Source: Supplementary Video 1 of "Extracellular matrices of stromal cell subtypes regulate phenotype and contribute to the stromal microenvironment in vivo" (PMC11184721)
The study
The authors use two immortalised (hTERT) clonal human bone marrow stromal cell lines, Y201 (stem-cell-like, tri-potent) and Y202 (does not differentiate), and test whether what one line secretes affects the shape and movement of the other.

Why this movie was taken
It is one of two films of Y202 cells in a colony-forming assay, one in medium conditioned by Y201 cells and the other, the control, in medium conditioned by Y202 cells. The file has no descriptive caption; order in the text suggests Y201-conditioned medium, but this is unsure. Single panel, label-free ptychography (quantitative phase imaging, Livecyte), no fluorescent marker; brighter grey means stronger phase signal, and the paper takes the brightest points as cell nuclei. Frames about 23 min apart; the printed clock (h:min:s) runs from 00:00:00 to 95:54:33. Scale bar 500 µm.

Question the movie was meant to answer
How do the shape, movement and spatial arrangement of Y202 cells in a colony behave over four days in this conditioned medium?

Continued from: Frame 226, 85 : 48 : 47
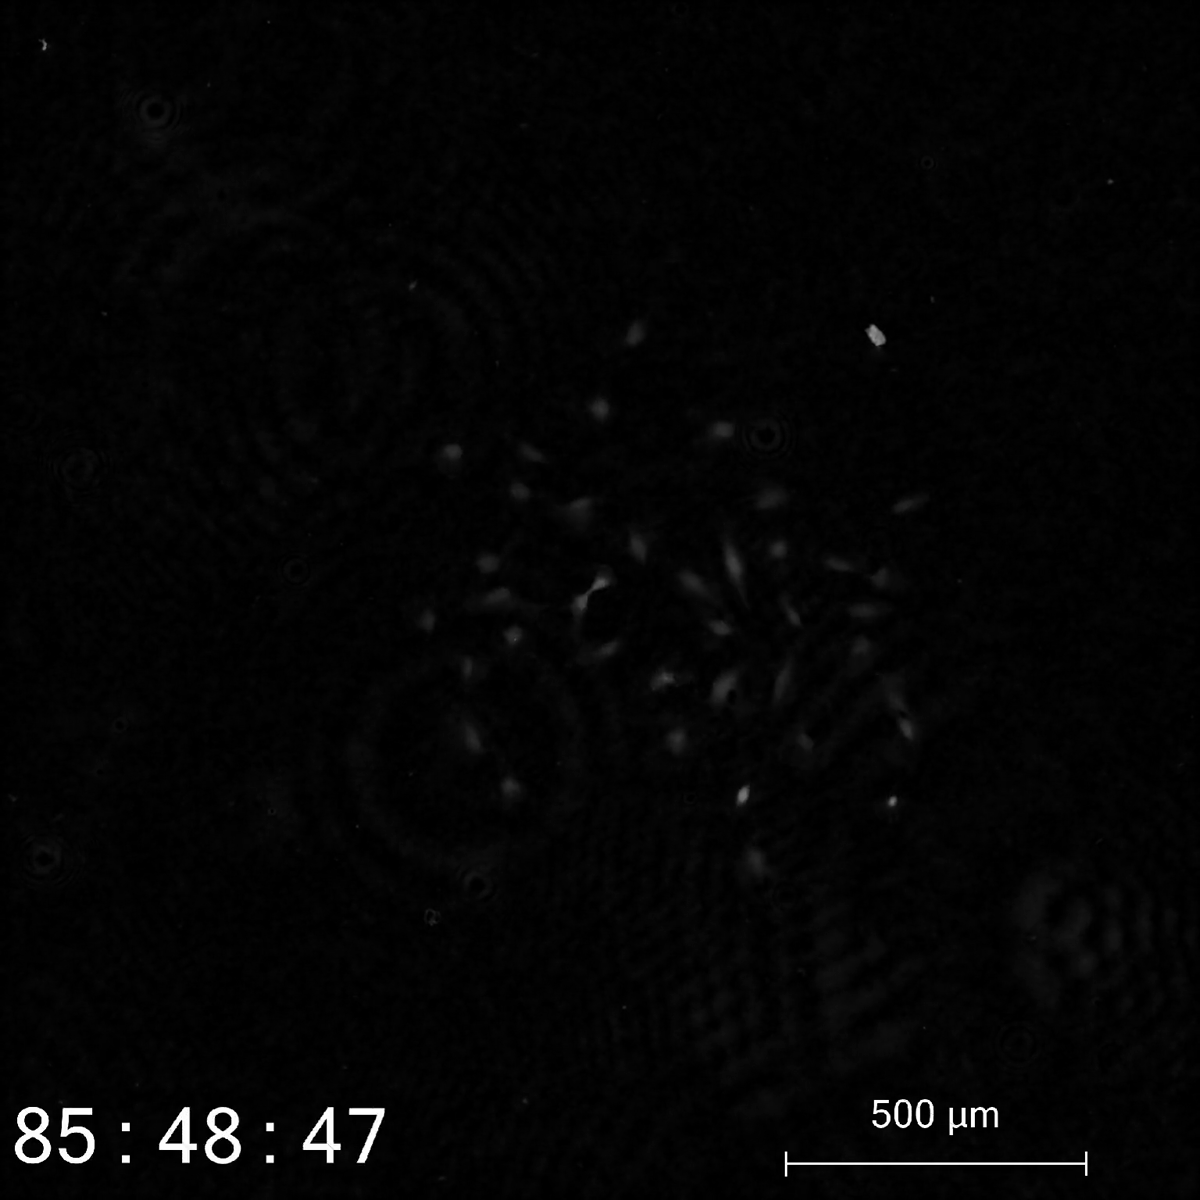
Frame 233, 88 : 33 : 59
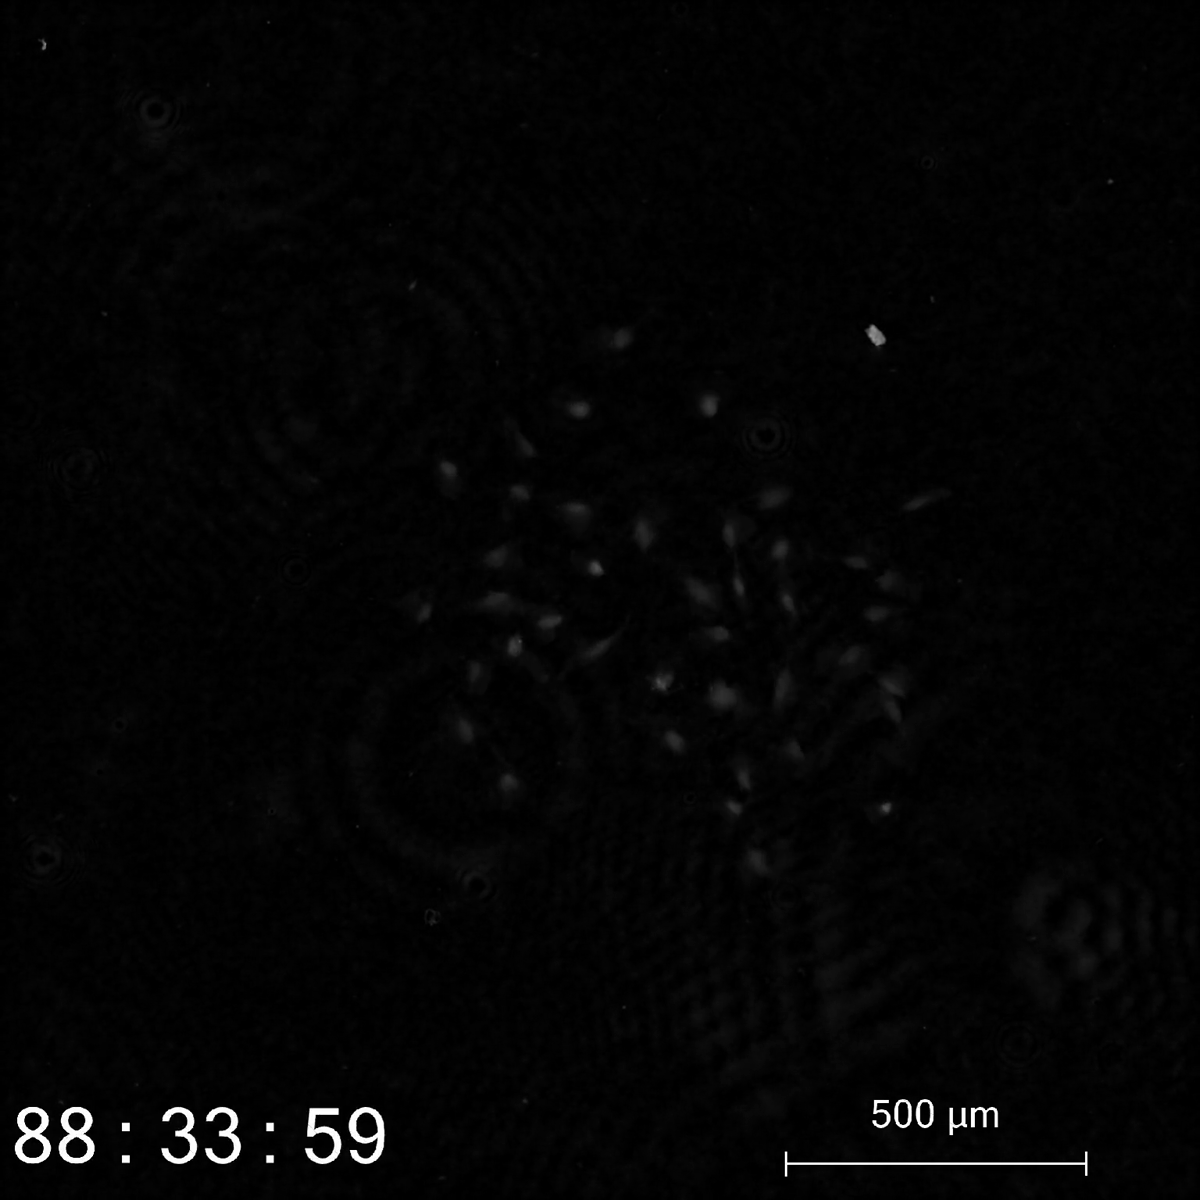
The colony keeps dividing at a modest pace: two cells split, taking it from thirty-nine to forty-one. The bright edge cell was indeed mitotic, becoming a tight pair at 86 h 44 min. An inner spindle goes faster, from flat at 85 h 49 min to compact by 86 h 16 min and a pair 28 minutes later, so both split in the same frame. They are cousins, daughters of the two slow sisters that opened the third round, and they divide after only about 22 and 23 hours, against 34 to 35 for their mothers. A slow cycle is therefore not simply passed on.

The spindle divides along its long axis and keeps a fine process while rounded, again fitting retained adhesions or retraction fibres guiding the division. The edge cell instead turned as it compacted, so its pair does not follow its earlier flat shape. The spindle's daughters dim and reach about 90 µm apart, still joined by a thin strand; the edge sisters reach about 50 µm.

The previous inner pair loses its visible link and separates from about 45 to 115 µm. One daughter crawls up to an older elongated cell, while its sister stays compact. The end-to-end edge contact has now lasted about six hours, ending side by side, so Y202 cells tolerate some contacts even as sisters disperse. No other cell is clearly rounding up at the end.

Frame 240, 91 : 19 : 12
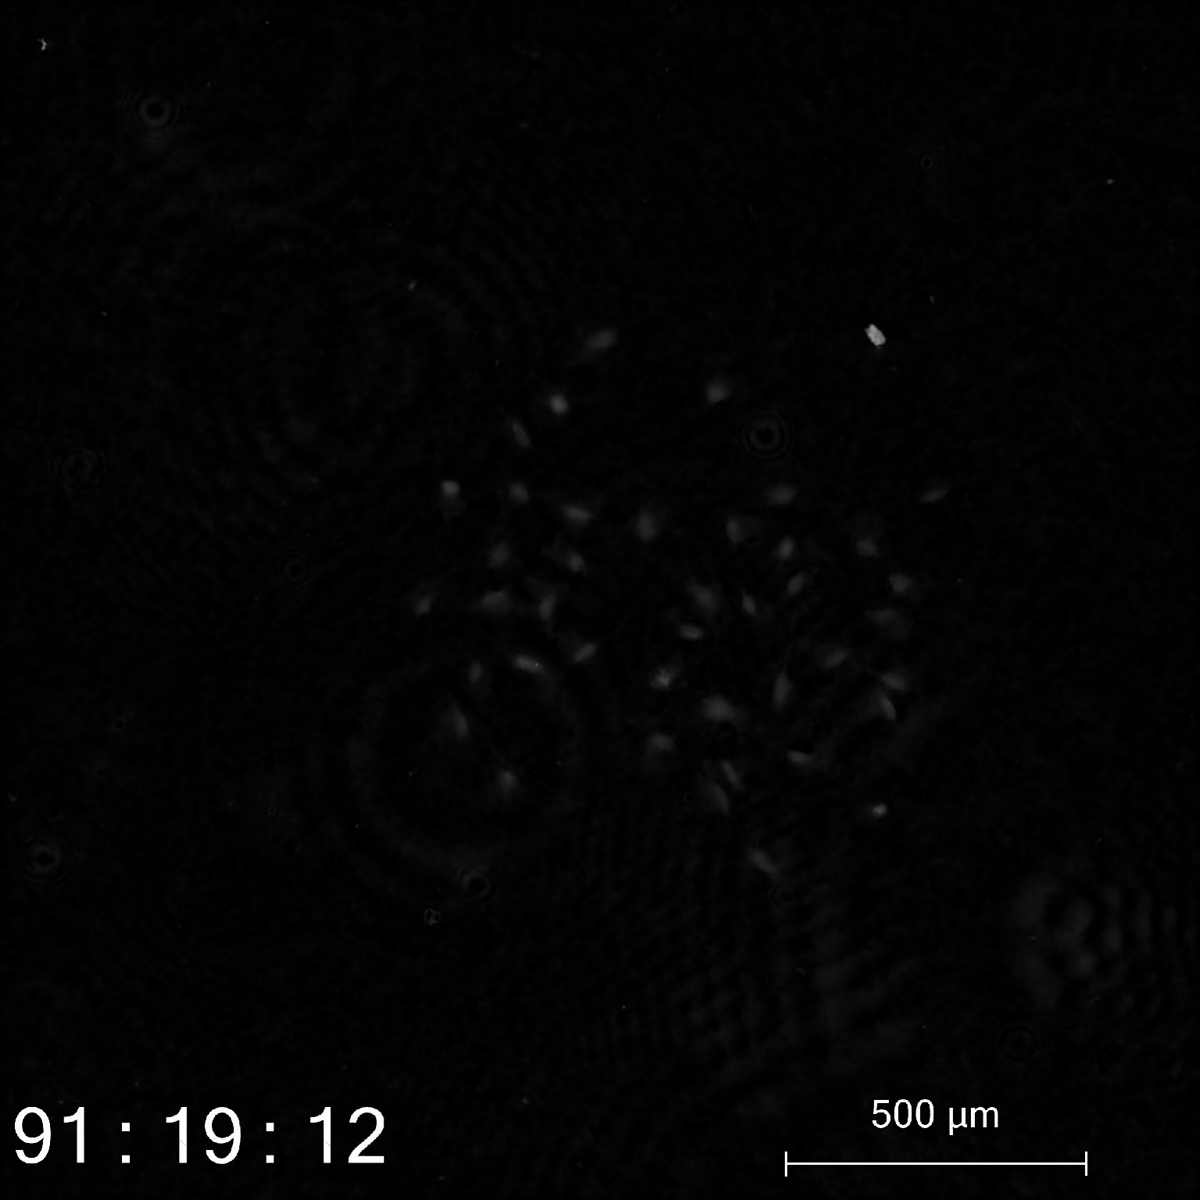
The colony is in another lull: I count forty-one cells at both ends, with no split or clear mitotic rounding. Most cells born in the long third round are probably still in interphase, though blurred synchrony means chance could also leave such a gap.

Meanwhile cells remodel individually. The strand-linked inner sisters lose their visible link by 89 h 56 min and reach about 125 µm apart. The edge sisters instead stay about 45 µm apart and elongate roughly parallel to each other, so dispersal after division is not universal. The compact daughter of the earlier inner pair finally dims and lengthens, probably by respreading, while drifting back toward its sister, from about 115 to 90 µm. That fits independent crawling better than persistent repulsion.

One long inner spindle withdraws its process within about two hours and shortens, as expected when distal adhesions release. Another extends a thin process inward. Orientations stay mixed and colony extent barely changes.

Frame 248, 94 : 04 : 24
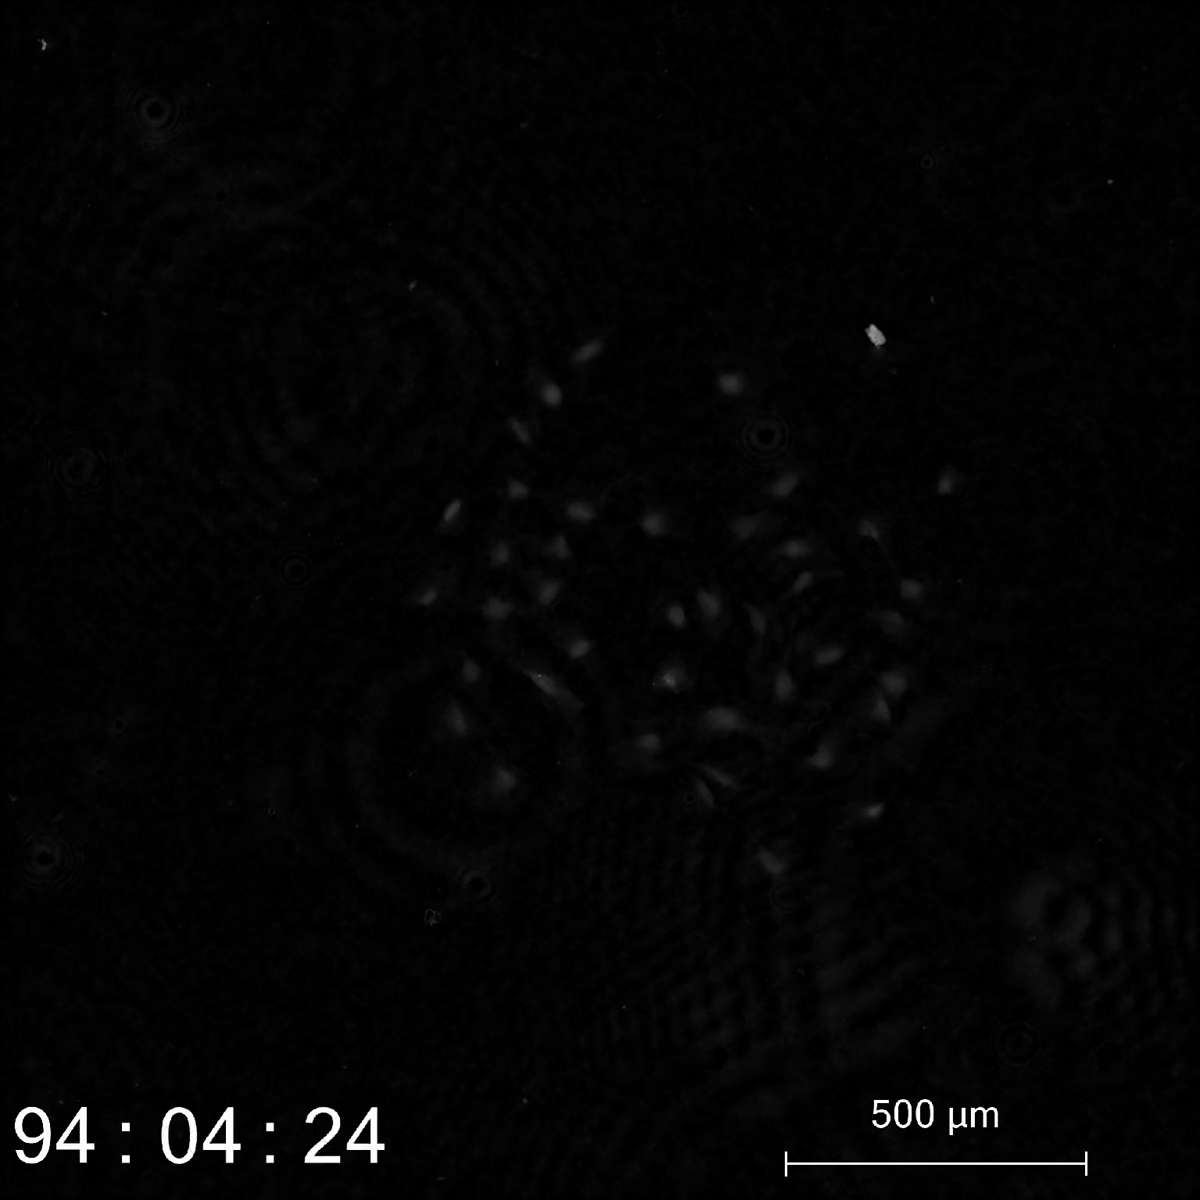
The colony's lull continues: all forty-one cells persist without a split or clear mitotic rounding, so division has now been absent for more than seven hours. Growth from six to forty-one cells implies an average doubling time near 34 hours, so about six or seven divisions would be expected in such a gap. Residual synchrony thus seems likelier than the chance I allowed for, since many cells are younger than the shortest recent cycles of about 22 hours. Slowing proliferation is also possible: several cells from the start of the third round are already 27 to 30 hours old, while the two cousins born with them divided at 22 to 23 hours.

Migration goes on. The speckled inner cell near the former loner's side of the colony's open middle stretches into a spindle over 100 µm long as its body shifts about 40 µm, probably protruding faster than its rear releases. Its bright speck was collected from the substrate by its mother. Two compact edge cells on opposite flanks dim and lengthen, as expected from respreading. A central cell instead becomes a compact oval by 92 h 14 min but has not divided, so compaction alone need not mean mitosis.

The close edge sisters remain about 35 to 45 µm apart, though one turns and their parallel alignment weakens. Local contact therefore coexists with independent steering, without colony-wide alignment.

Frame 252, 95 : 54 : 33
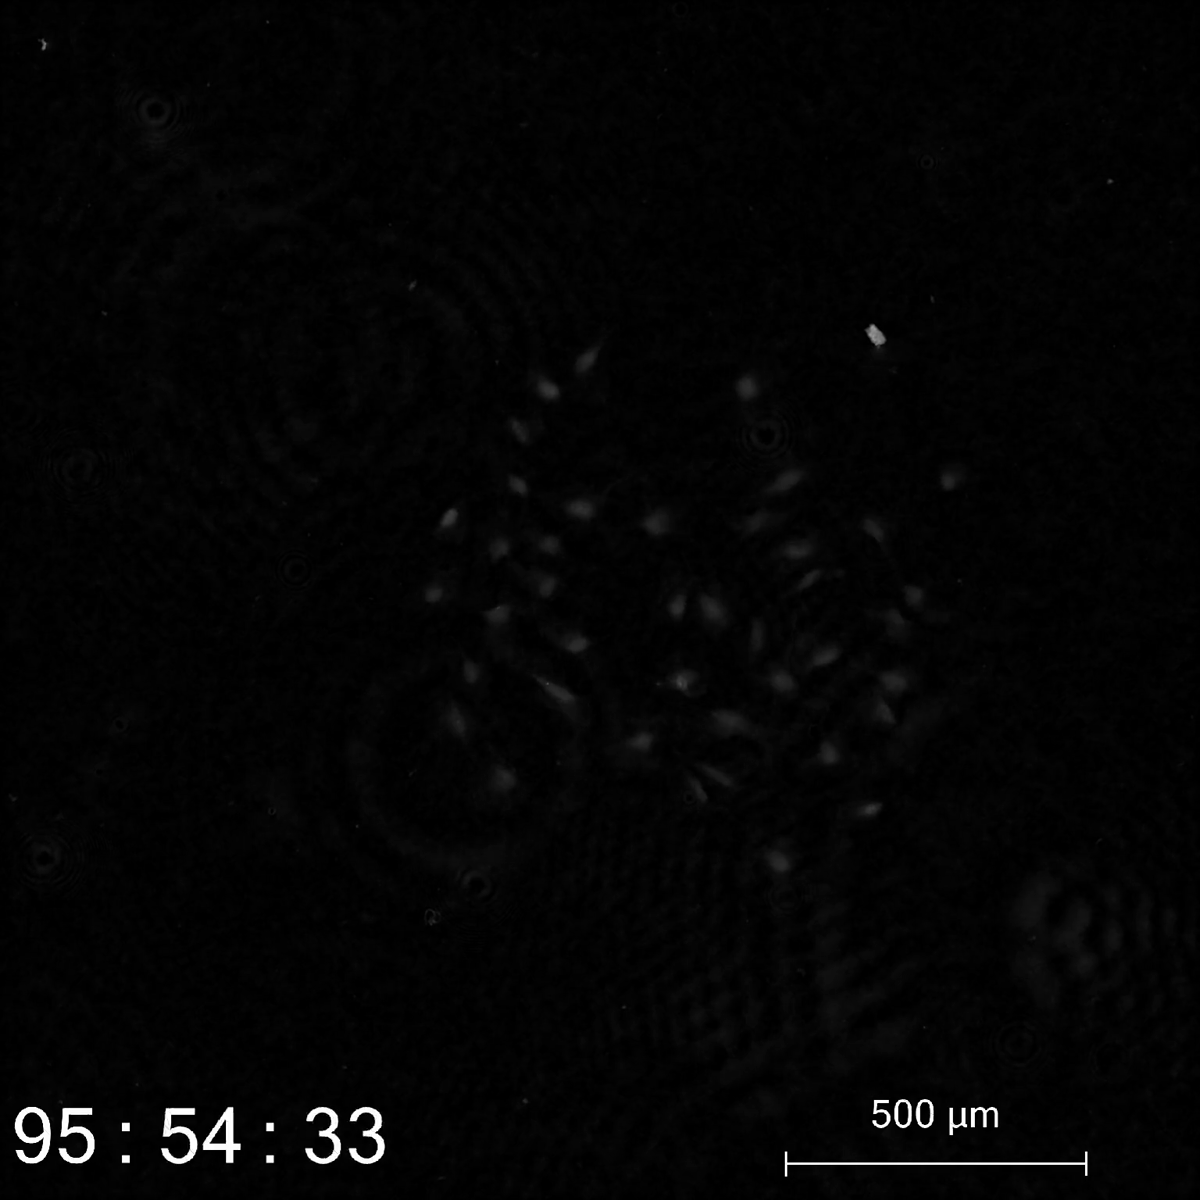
The colony ends the recording still in its lull: all forty-one cells remain, none divides or clearly rounds up, and the gap now exceeds nine hours. About eight divisions would be expected at the average rate, so residual synchrony or slowing proliferation fits better than chance, but the film stops too soon to separate them. One inner cell, the sister of the one that inherited most of the granular clump in the first burst, has not divided in 63 hours; it could be quiescent or very slow. The compact central cell becomes slimmer without dividing, again showing that compaction need not mean mitosis.

Crawling is modest. The granule-carrying inner cell shifts about 20 µm and remains intact. The speckled spindle shortens slightly, probably by withdrawing an end. The close edge sisters stay about 40 µm apart.

Over four days the colony widens from about 235 to 900 µm while cell number rises nearly sevenfold. Its outline grows more than fortyfold in area, so density falls from about 500 to 80 cells per square millimetre and typical nearest-neighbour spacing rises from about 65 to 85 µm: migration has outpaced proliferation. The cells remain loosely spaced without common alignment; whether the conditioned medium causes this needs the control.

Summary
Y202 stromal cells build this colony by coupling division to individual crawling. Each cell probably protrudes, adheres and slowly releases its rear. Before most divisions the cell becomes compact and bright as mass gathers into a thicker body, then daughters flatten, dim and usually move apart.

Six cells at 0 h become seven by 7 h 20 min and spread without dividing until 29 h. A burst then gives fourteen by 34 h. Three complete sister pairs divide again between 46 and 52 h, giving twenty, with cycles of only 17 to 20 hours. From about 64 to 87 h a drawn-out phase raises the count to forty-one. It mixes seven of the eight cells that skipped the second round (32 to 47 hours), all twelve daughters of that round (22 to 39 hours), and two still younger cousins (22 to 23 hours). No cell visibly divides in the last nine hours, and I saw no clear cell death.

The colony widens from about 235 to 900 µm. Its area grows faster than cell number, leaving a loose network with changing gaps, transient contacts and mixed orientations.

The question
The movie answers this partly. It clearly shows Y202 cells switching between compact, spindle and pronged shapes, crawling individually and staying dispersed. The frames at 0 h, 47 h 43 min, 70 h 40 min, 82 h 36 min and 95 h 54 min show the group enlarging without forming a sheet or aligning as a whole, although neighbours sometimes pair or line up locally. Thin edges may be invisible, so true cell length and contact are underestimated. Some granular or spiky looks are debris: one clump passes from cell to cell and through two divisions.

The movie cannot say whether the conditioned medium causes any of this. It shows one colony and the identity of the medium is uncertain. In the paper's companion film the cells draw out much further, some beyond 300 µm with fine processes (typical last-day bodies about 56 µm against 41 µm here). That difference could come from the medium or from the colony, and without knowing which film is which it has no direction. Matched, labelled colonies with tracked speed, elongation and spacing are needed.

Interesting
1. Division timing runs in families. In nine of thirteen sister pairs born in the bursts, sisters divide within three hours of each other, although cycles range from 17 to 47 hours; three pairs split 10 to 15 hours apart, and one cell has not divided in 63 hours while its sister took 34. Primary human marrow stromal colonies are also more synchronized than independent cells would be (PMC13473582). Slow mothers had fast daughters, so the speed itself is not fixed. I am fairly confident of the pattern, less of its cause. A FUCCI cell-cycle reporter, filmed longer, would test it and the final lull.

2. About four in five splits with a clear mother axis fall within 30° of it, sometimes with a fine process kept during rounding, but several lie oblique or crosswise. In HeLa cells adhesion geometry guides the spindle through retraction fibres (PMC4910015); this may hold here. Confidence is moderate, given real frame steps near 28 minutes. Faster imaging of tubulin and adhesions on patterned substrates, with integrin perturbation, would test this.

3. Sisters usually separate, yet one pair stays about 40 µm apart for hours, another comes back from over 110 to 60 µm, and one daughter keeps a contact for about six hours. Contact repulsion may be weak or absent, with random crawling doing much of the dispersal. Confidence is low to moderate. Tracking velocities before and after contact, with membrane labels and simulated random walks, would separate these.

